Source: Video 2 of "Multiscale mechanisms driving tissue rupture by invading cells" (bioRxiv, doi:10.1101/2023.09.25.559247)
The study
The authors place clusters (spheroids, about 50 µm) of human ovarian cancer cells (OVCA433) on a confluent single layer of human mesothelial cells (ZT, an immortalised line from a benign pleural effusion) and film the co-culture live, to study how cell clusters interact with a tissue barrier.

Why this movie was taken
Other movies use mesothelium on glass; here it is grown on Matrigel (the methods name Geltrex), a softer matrix substrate, to compare the cell-cell contacts. Green: GFP in the mesothelial cells. Red: E-cadherin-tdTomato, an intercellular adhesion protein, in the mesothelium. The small top-left inset appears to be the brightfield view showing the spheroid; it is unsure whether the spheroid carries any fluorescence. Spinning-disk confocal, 60x; the printed clock runs from 0 to 468 min, about 3 min per frame. Scale bars are drawn, but their length is not stated for this movie.

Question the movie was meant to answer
What happens, if anything, to the mesothelial cells and their E-cadherin contacts while a spheroid is on the layer, and where and when?

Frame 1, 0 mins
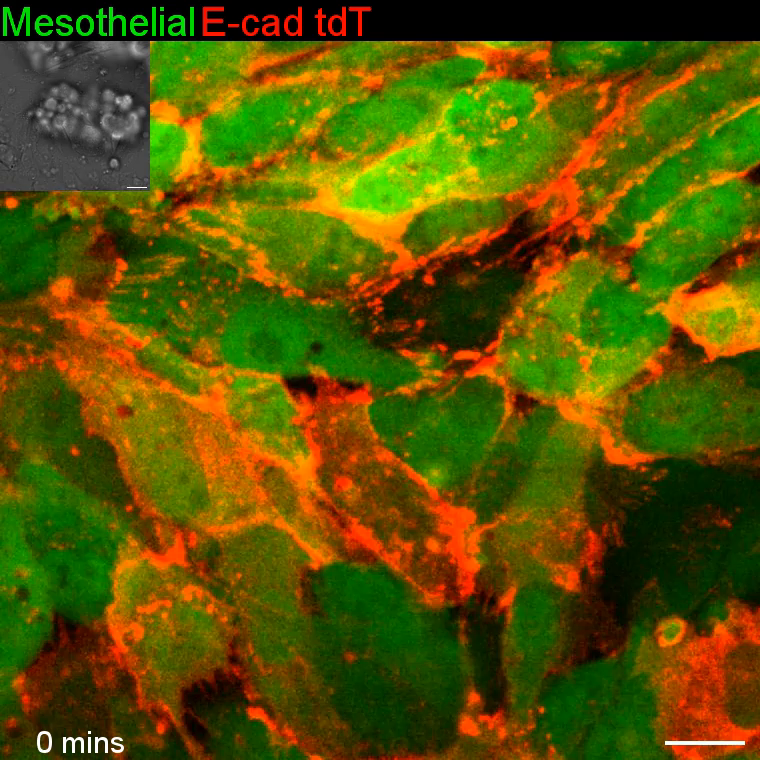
The mesothelium is the single cell layer that lines the peritoneal cavity, and ovarian cancer clusters must attach to it and get past it to reach the matrix beneath. Its cells are held together partly by E-cadherin, whose extracellular domains bind between neighbours while catenins link its tail to actin, so the contacts both bear tension and can be remodelled by endocytosis and recycling. The experiment asks whether these contacts hold, rearrange or break under a cancer spheroid when the layer sits on soft matrix.

At the start, the mesothelial cells form a largely continuous, crowded sheet of elongated and polygonal cells. E-cadherin-tdTomato is concentrated along many shared borders, in places as thick bands, elsewhere as serrated, finger-like contacts that suggest overlapping or pulled edges. Puncta and a few rings inside cells are probably vesicles carrying E-cadherin. Expression varies from cell to cell, so a weak border may reflect low reporter rather than a weak junction, and the dark patches could be dim cells or small gaps. In the brightfield inset, the spheroid is still a lumpy cluster of rounded cells; if the inset shows the same field, it already lies over this layer. No opening clearly attributable to it is visible yet.

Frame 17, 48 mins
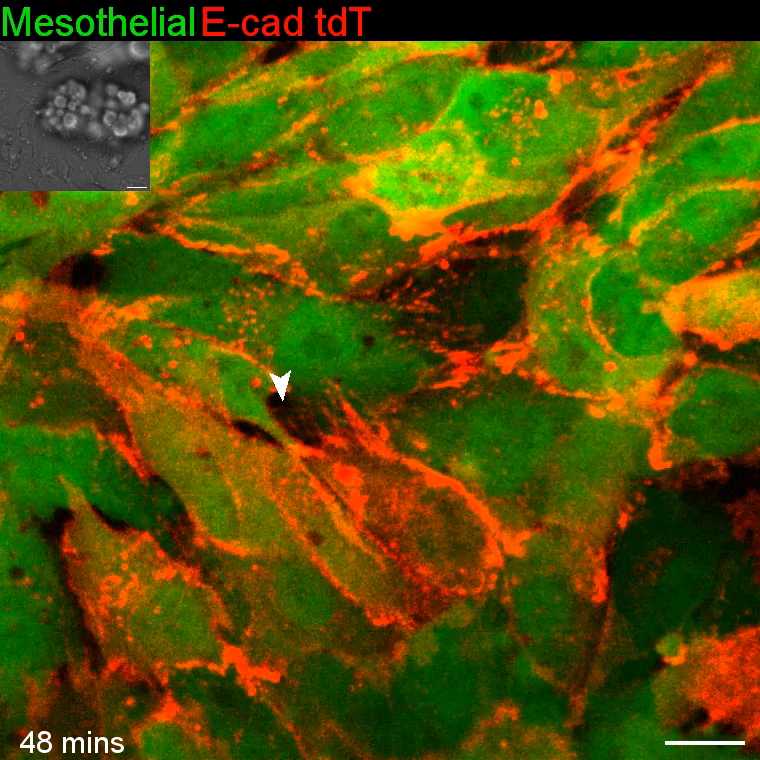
The mesothelial layer is losing a contact locally rather than coming apart as a sheet. The small dark notch where three cells meet, ambiguous earlier, now behaves like a real gap: it stays narrow until about 15 min, widens by 24 min (authors' arrowheads), and by 48 min has a second slit beside it. The E-cadherin-rich cell bordering it loses its blunt end, which frays into E-cadherin-bearing strands resembling retraction fibres, while the GFP-positive neighbour tapers to a thin point.

This suggests that actomyosin tension exceeded adhesion at that junction, with cadherin clusters pulled out along the strands. Failed adhesion or a push from a tumour cell are alternatives, since tumour cells are not identifiable here. The same cell keeps a strong E-cadherin band on its opposite flank. Another space opens at the far left, while a bridged space at the lower left closes, so some turnover may be ordinary motility. The spheroid remains a compact, lumpy cluster.

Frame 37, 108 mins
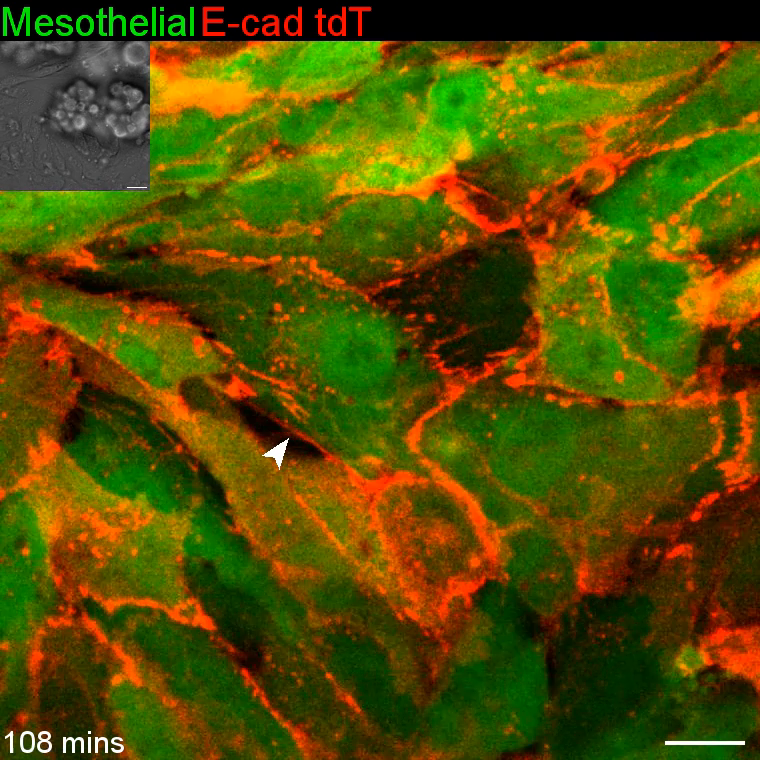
The mesothelial layer is rearranging its contacts around a gap that persists but does not grow into a wide opening. Between 57 and 69 min the tapered GFP-positive cell loses the thin tip that separated the two slits, so they merge. The E-cadherin-rich cell draws in its frayed end and becomes compact, while the neighbour with the large round nucleus appears to spread into the space it left. From about 87 min a straight, thin E-cadherin line borders the remaining lens-shaped gap, probably a taut edge under actomyosin tension, although myosin is not labelled.

Adhesion is not failing everywhere: by 99 min a continuous, curved E-cadherin border has formed beside the compact cell, near the earlier serrated contacts. On the left, a GFP-positive cell elongates and slides between neighbours, with a space opening behind it and later shrinking. This strengthens the case for motility and neighbour exchange, with or without spheroid influence. The spheroid looks more two-lobed but has not obviously spread.

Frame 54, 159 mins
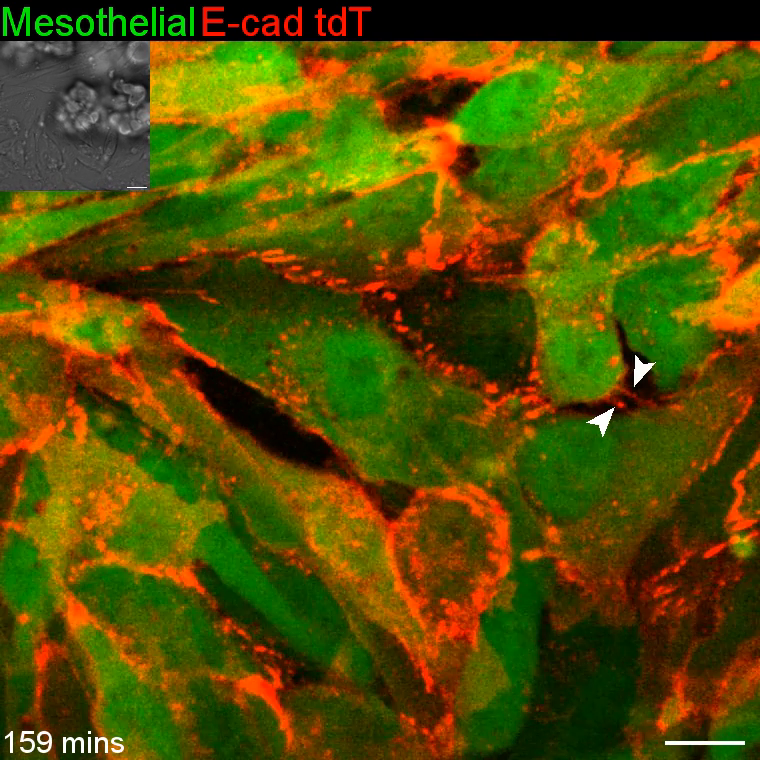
The mesothelium is now opening at several separate cell corners. By 117 min a second gap appears where two strongly GFP-positive cells meet the large cell below them. It is broadest around 126–132 min, then narrows at the corner while a slit extends up between the two cells. The left-hand cell draws in to a rounded column, so contraction probably peels the contacts apart from this three-cell corner, where tension converges. By 159 min E-cadherin-bearing material spans the corner (arrowheads), either residual tethers or a contact re-forming.

The first gap has lengthened and widened into a clear lens, so my earlier reading that it would stay limited was premature, and its taut E-cadherin edge has faded. The curved border beside the compact cell also proved transient, losing its upper stretch around 132–150 min. A third opening grows near the top beside a bulging GFP-positive cell. The spheroid remains compact, with no visible tumour cell entering a gap, so its causal role is unproven.

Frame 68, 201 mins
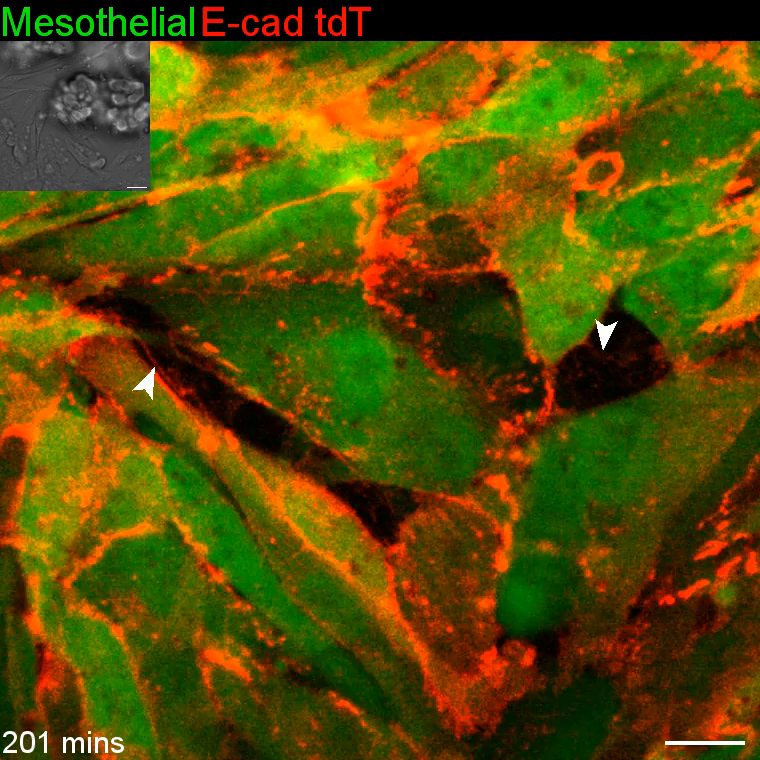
The mesothelium is now both breaking and resealing. At the three-cell corner, E-cadherin-bearing strands still span the opening at 165 min, then the gap widens quickly by 174–186 min and is a broad hole at 201 min, nearly three times its area at 177 min. This favours residual tethers over the re-forming contact I allowed earlier. The columnar GFP-positive cell loses its blunt end and tapers to a point, still joined at its tip by a thin E-cadherin border, so tension probably concentrates on that surviving contact.

The older lens gains a second break beyond its upper-left end. The E-cadherin-rich contact there is intact at 174 min and split by 177 min, leaving fine parallel strands between small voids (arrowheads) and an E-cadherin-dense plug that at first separates them from the lens. So sudden a failure suggests the contact was already loaded. The plug then gives way, and a long, partly bridged cleft reaches the compact cell, whose E-cadherin rim has dimmed.

The top opening instead closes between 165 and 174 min, as E-cadherin-rich neighbours cover it, so failure is local and reversible. A small new gap appears below a rounded GFP-positive cell body. The spheroid remains compact, and no tumour cell is identifiable in any gap.

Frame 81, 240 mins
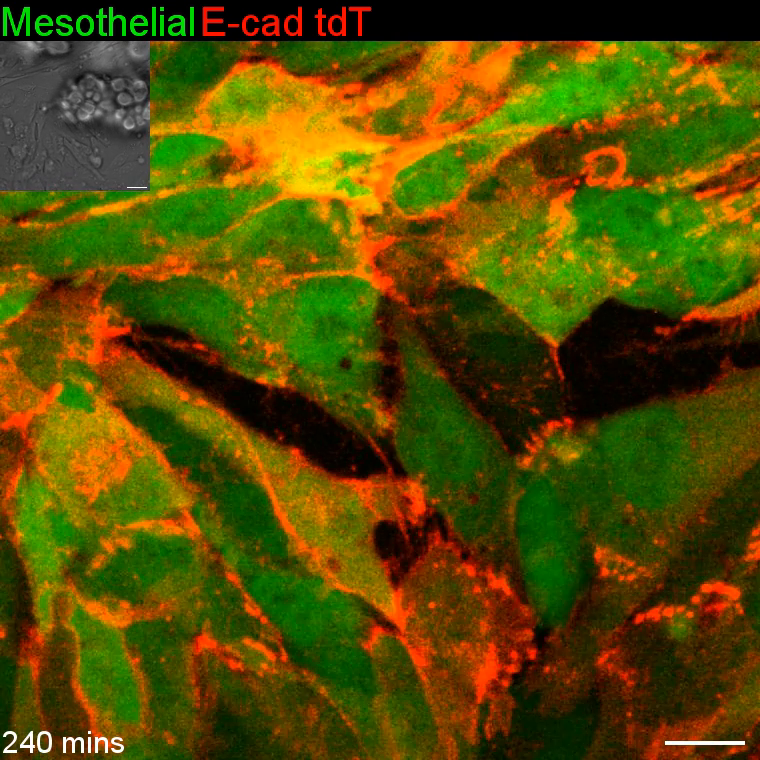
The mesothelium is now failing along whole cell borders as well as at corners. The right-hand three-cell opening extends between the upper GFP-positive cell and the large cell beneath it, becoming a cleft to the field edge and more than doubling in area since 201 min, while the tapered cell stays attached by its E-cadherin-bearing tip. The older lens clears most of its bridging strands by about 228 min, leaving E-cadherin concentrated at its upper-left end, probably as tethers broke or retracted.

What looked like one large cell with a round nucleus resolves from 207 min into two, probably overlapping, cells; the second may be what filled the space I credited to the first. By 240 min a new slit parts them.

Repair continues nearby: around 222 min the elongated cell bridges to the second cell, separating the lens from the compact cell's gap. Tension persists there, as the compact cell's upper edge draws out comb-like E-cadherin strands. The spheroid stays clustered, with no sign that it is loosening or spreading, and no invading cell is identifiable.

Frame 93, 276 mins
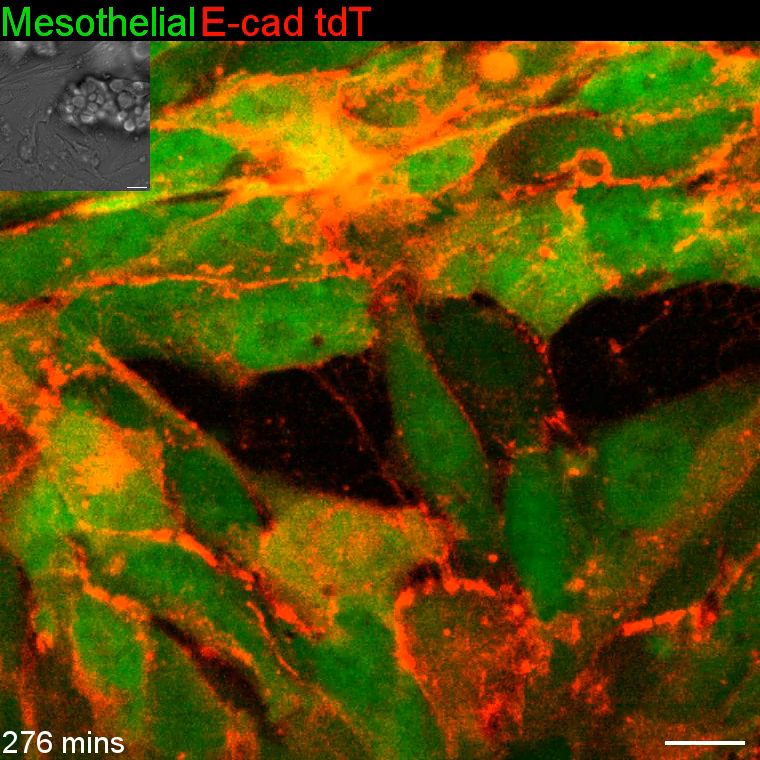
The mesothelium has lost the cell bridge between two openings, turning a cleft into a broad hole. The large upper cell still reaches down between the lens and the newer slit at 252 min. By 258 min the slit has widened and the extension is thin, and at 261 min the cell has withdrawn it and the two spaces have merged. The cell then compacts into a blunt oblong, leaving a fine E-cadherin-bearing strand and scattered puncta across the hole. Such quick recoil fits release of stored contractile tension once the last contacts fail; the strand is probably a retraction fibre, the puncta membrane left on the matrix.

The right-hand hole also deepens and shows similar strands, although the tapered cell keeps its E-cadherin contact at the tip.

The compact cell's gap instead nearly reseals: comb-like strands still span it at 252–258 min, then the elongated cell broadens against it, and by 276 min only narrow slits between E-cadherin-bearing strands remain at the join. A new slit opens at the lower left. The spheroid stays compact, with no identifiable tumour cell in either hole.

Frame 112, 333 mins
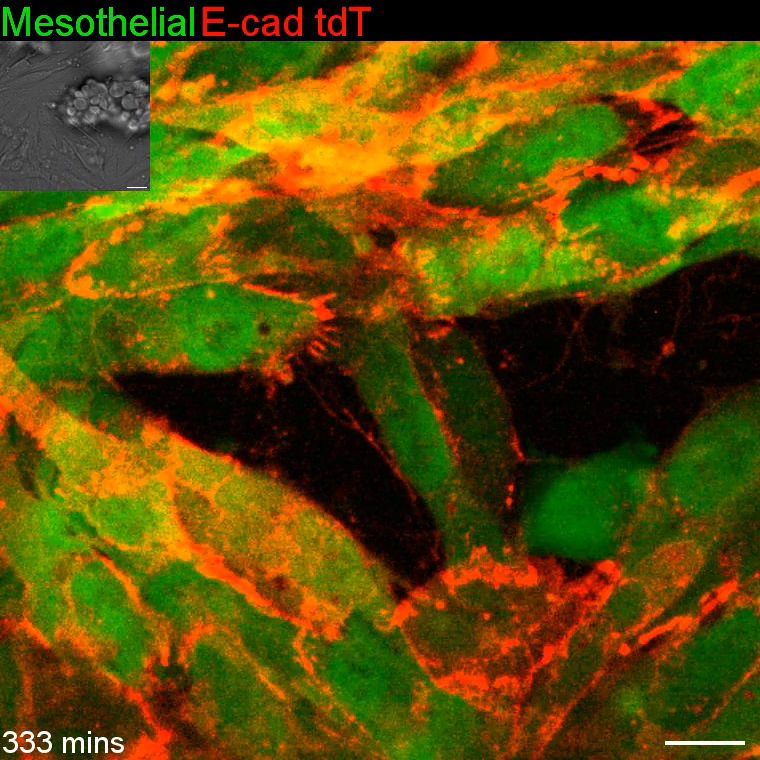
The mesothelium is down to a narrow bridge between two broad holes. Between 288 and 291 min the large lower cell abruptly loses its E-cadherin cluster on the dim cell and draws back, keeping an E-cadherin-rich rim, and the right-hand hole gains about a sixth in area; so sudden a release fits recoil of a loaded contact. The tapered GFP-positive cell lets go of its own tip between 300 and 306 min and flattens into a smooth edge, so the hole now runs along the dim cell's flank. That dim cell and its spindle-shaped neighbour span the opening almost alone.

The lower cell's withdrawal exposes the slender GFP-positive cell at the bridge's lower end. It draws in its pointed upper end from about 294 min and is rounded by 333 min, leaving a small gap beneath. It has probably lost adhesion to its neighbours; mitotic rounding is possible, but no division is seen.

Around the left-hand hole, the upper cell develops comb-like E-cadherin fingers from 306 min, suggesting contacts under pull, while E-cadherin-rich cells spread along the lower margin and cover the elongated cell. The lower-left slit closes by about 300 min, though another notch opens at a nearby corner, and a strand-crossed opening appears at the upper right by about 315 min. The spheroid remains clustered, with no identifiable tumour cell in either hole.

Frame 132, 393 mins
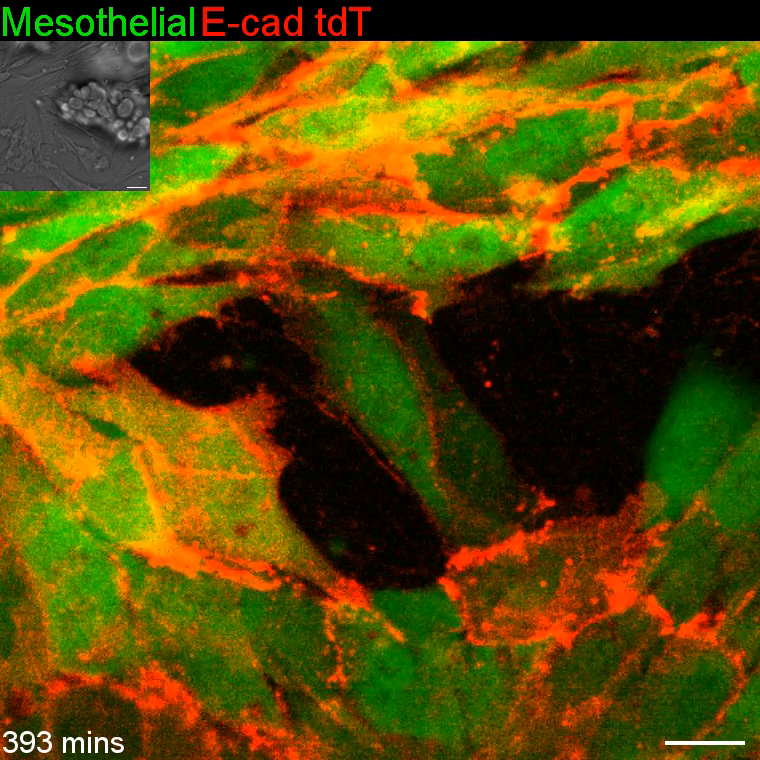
The mesothelium keeps losing contacts at the ends of its bridge while cells on the hole margins crawl to reseal what they can. The upper cell's comb-like E-cadherin fingers proved to be failing tethers: only sparse strands remain by 354 min, and from 363 min the cell end is free and blunt, then recedes obliquely, so the left hole opens upward. The E-cadherin-rich cell opposite trades its straight edge for ruffled lobes from about 354 min, probably lamellipodia, and meets the upper cell to narrow the hole's left corner. The smooth concave arcs between lobes suggest edge tension.

The rounded GFP-positive cell lets go of the bridge by 342 min, shifts away and re-elongates without dividing, making mitotic rounding unlikely. The right hole takes its place, although the compact cell spreads a lamella toward it.

The bridge survives, anchored to the compact cell by a dense E-cadherin band. The upper-right opening closes by about 372 min with a continuous E-cadherin border, so repair capacity persists. The spheroid remains clustered; no invading cell is identifiable.

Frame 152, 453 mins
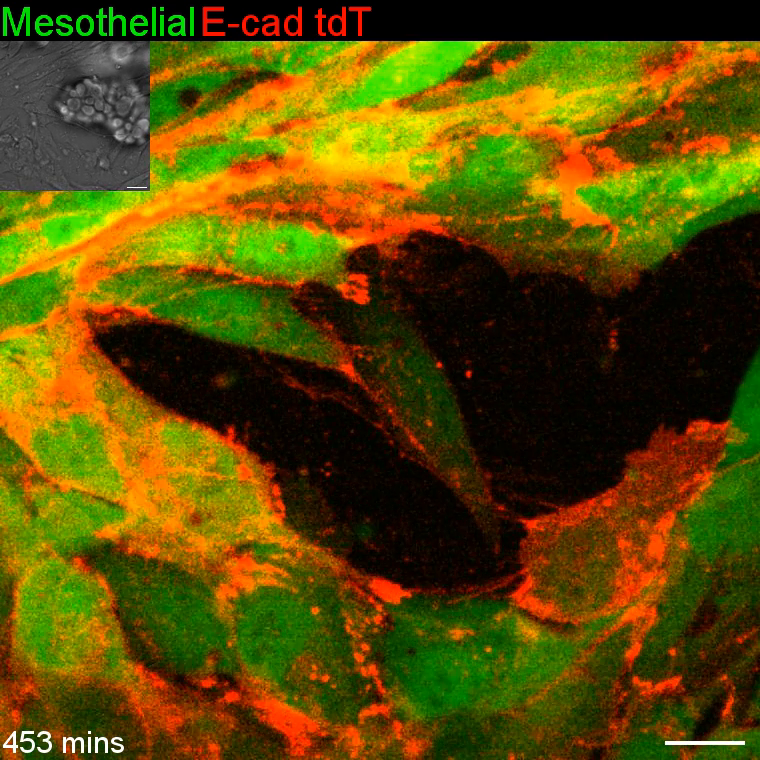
The mesothelial bridge now loses its lower anchorage, so the two holes are separated there only by a tapering cell tip and fine strands. The E-cadherin band to the compact cell is still dense at 414 min, yet a gap has opened there by 423 min. Abundant E-cadherin therefore did not make this contact durable; tension, actin coupling or matrix adhesion may have decided it.

The spindle-shaped cell thins its lower end to a tail from 414 min, then recoils, is compact by 432 min and lies along the upper margin by 453 min. The left pocket and lens merge as it leaves. The dim cell remains, joined to it by an E-cadherin line, although a slit has opened along part of their border.

Above, the border between two upper cells splits between 402 and 405 min, and the right hole bulges upward, its smooth arc and trailing strands suggesting contractile withdrawal. The open area reaches about a fifth of the field. Repair is attempted at two margins: the freed compact cell spreads an E-cadherin-rich lamella along the right hole, and from about 426 min a faint GFP-positive sheet, probably a thin mesothelial lamella, enters the left hole from its lower margin. The spheroid remains clustered; no invading cell is identifiable.

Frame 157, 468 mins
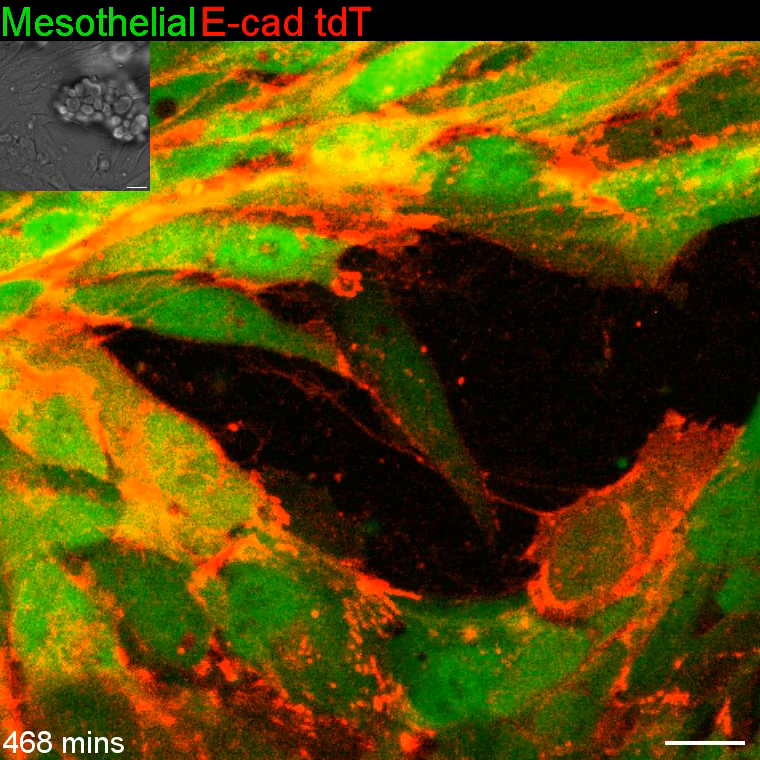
The mesothelium ends the movie still open, with contacts failing at some hole margins while other cells spread. The compact cell repositions rather than simply repairing: its E-cadherin-rich lamella advances along the right hole's flank, but its opposite end draws back from the lower margin between about 456 and 465 min. The strand joining it to its lower neighbour shrinks to a stub, and E-cadherin gathers into a thick arc at its rear, probably as membrane and cortex contract there. A fine, straight tether still links it to the dim cell, so the link is reduced but not gone.

The scalloped upper margin of the right hole smooths as the upper cell spreads into its recesses. The pocket beside the spindle-shaped cell widens, although its E-cadherin line to the dim cell holds. Comb-like contacts between two lower cells suggest new strain.

The spheroid remains clustered, with no identifiable tumour cell in either hole. The movie therefore shows persistent, tension-like junction rupture on soft matrix with partial repair, but without a spheroid-free control it cannot show that the spheroid caused it.

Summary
The mesothelium is a sheet of contractile cells coupled partly by E-cadherin, which links neighbours and, through catenins, their actin. It began nearly continuous, with one ambiguous notch at a cell corner. That notch widened by 24 min and became a clear lens by 159 min. A second opening appeared at a three-cell corner by 117 min and was a broad hole by 201 min. Contacts then split along whole borders, drawing E-cadherin into combs and strands before cell ends recoiled, often within one or two 3-min frames: beyond the lens at 174–177 min, a cell bridge at 258–261 min, the dim cell's lower contact at 288–291 min and an upper border at 402–405 min. Clear gaps covered about 1% of the field until 159 min, then 5% at 240, 13% at 333 and 21% at 468 min.

Smaller gaps resealed as neighbours spread: near the top by 174 min, beside the compact cell by about 288 min, at the upper right by 372 min. By 333 min two broad holes flanked a narrow bridge, which lost its dense E-cadherin anchorage by 423 min. At 468 min only the dim cell, its tapering tip and fine tethers separated the holes. Tension exceeding adhesion probably drove this, although force was not measured.

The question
The movie answers partly. Mesothelial contacts rupture while a spheroid is present: the lens and corner split are visible at 159 min, the broad hole and cleft at 240 min, the enlarged holes at 393 min, and the nearly joined openings at 468 min. Rupture starts mainly at cell corners and spreads along borders. E-cadherin contacts stretch into fibrillar bridges separated by small voids, which then break; E-cadherin persists as tethers and edge bands, with local repair. So E-cadherin is rearranged rather than simply lost. The paper's Video 1, without the matrix layer, shows similar strands and voids, so they are not peculiar to soft matrix; the two movies do not allow a matched comparison of rates.

The cause is not shown here. The spheroid stays clustered in the inset, which cannot be registered exactly; at a similar scale it would lie over the area where both holes open. No tumour cell is identifiable in the holes, and there is no spheroid-free control. In the paper's Video 5, control layers open beneath spheroids within 201 min, while layers lacking α5 integrin, or with α5 integrin fused to inhibitory RhoA, stay closed. This favours an active, adhesion-dependent mesothelial response, but was not tested in this movie.

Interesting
First, a dense E-cadherin band failed between 414 and 423 min, while the weaker-looking contact between the dim and spindle-shaped cells, though partly split, held to the end. Contact strength may depend on actin coupling or load more than on E-cadherin amount. Confidence is moderate, since reporter levels vary between cells. Image α-catenin and vinculin, and cut contacts by laser to compare recoil.

Second, small gaps often closed, while the two largest holes kept growing. There may be a size or tension threshold beyond which cell spreading cannot reseal the layer. Confidence is low to moderate, from few gaps. Make laser wounds of graded size with and without spheroids, and inhibit myosin or Rac.

Third, retreating cells left E-cadherin-bearing strands and puncta in the holes (276, 393, 468 min), probably retraction fibres and shed membrane. These might guide mesothelial repair, such as the faint GFP-positive sheet entering the left hole from about 426 min, or offer tumour cells a foothold. Confidence is moderate for their identity and low for function. Label membrane and integrins, then track whether cells follow them.

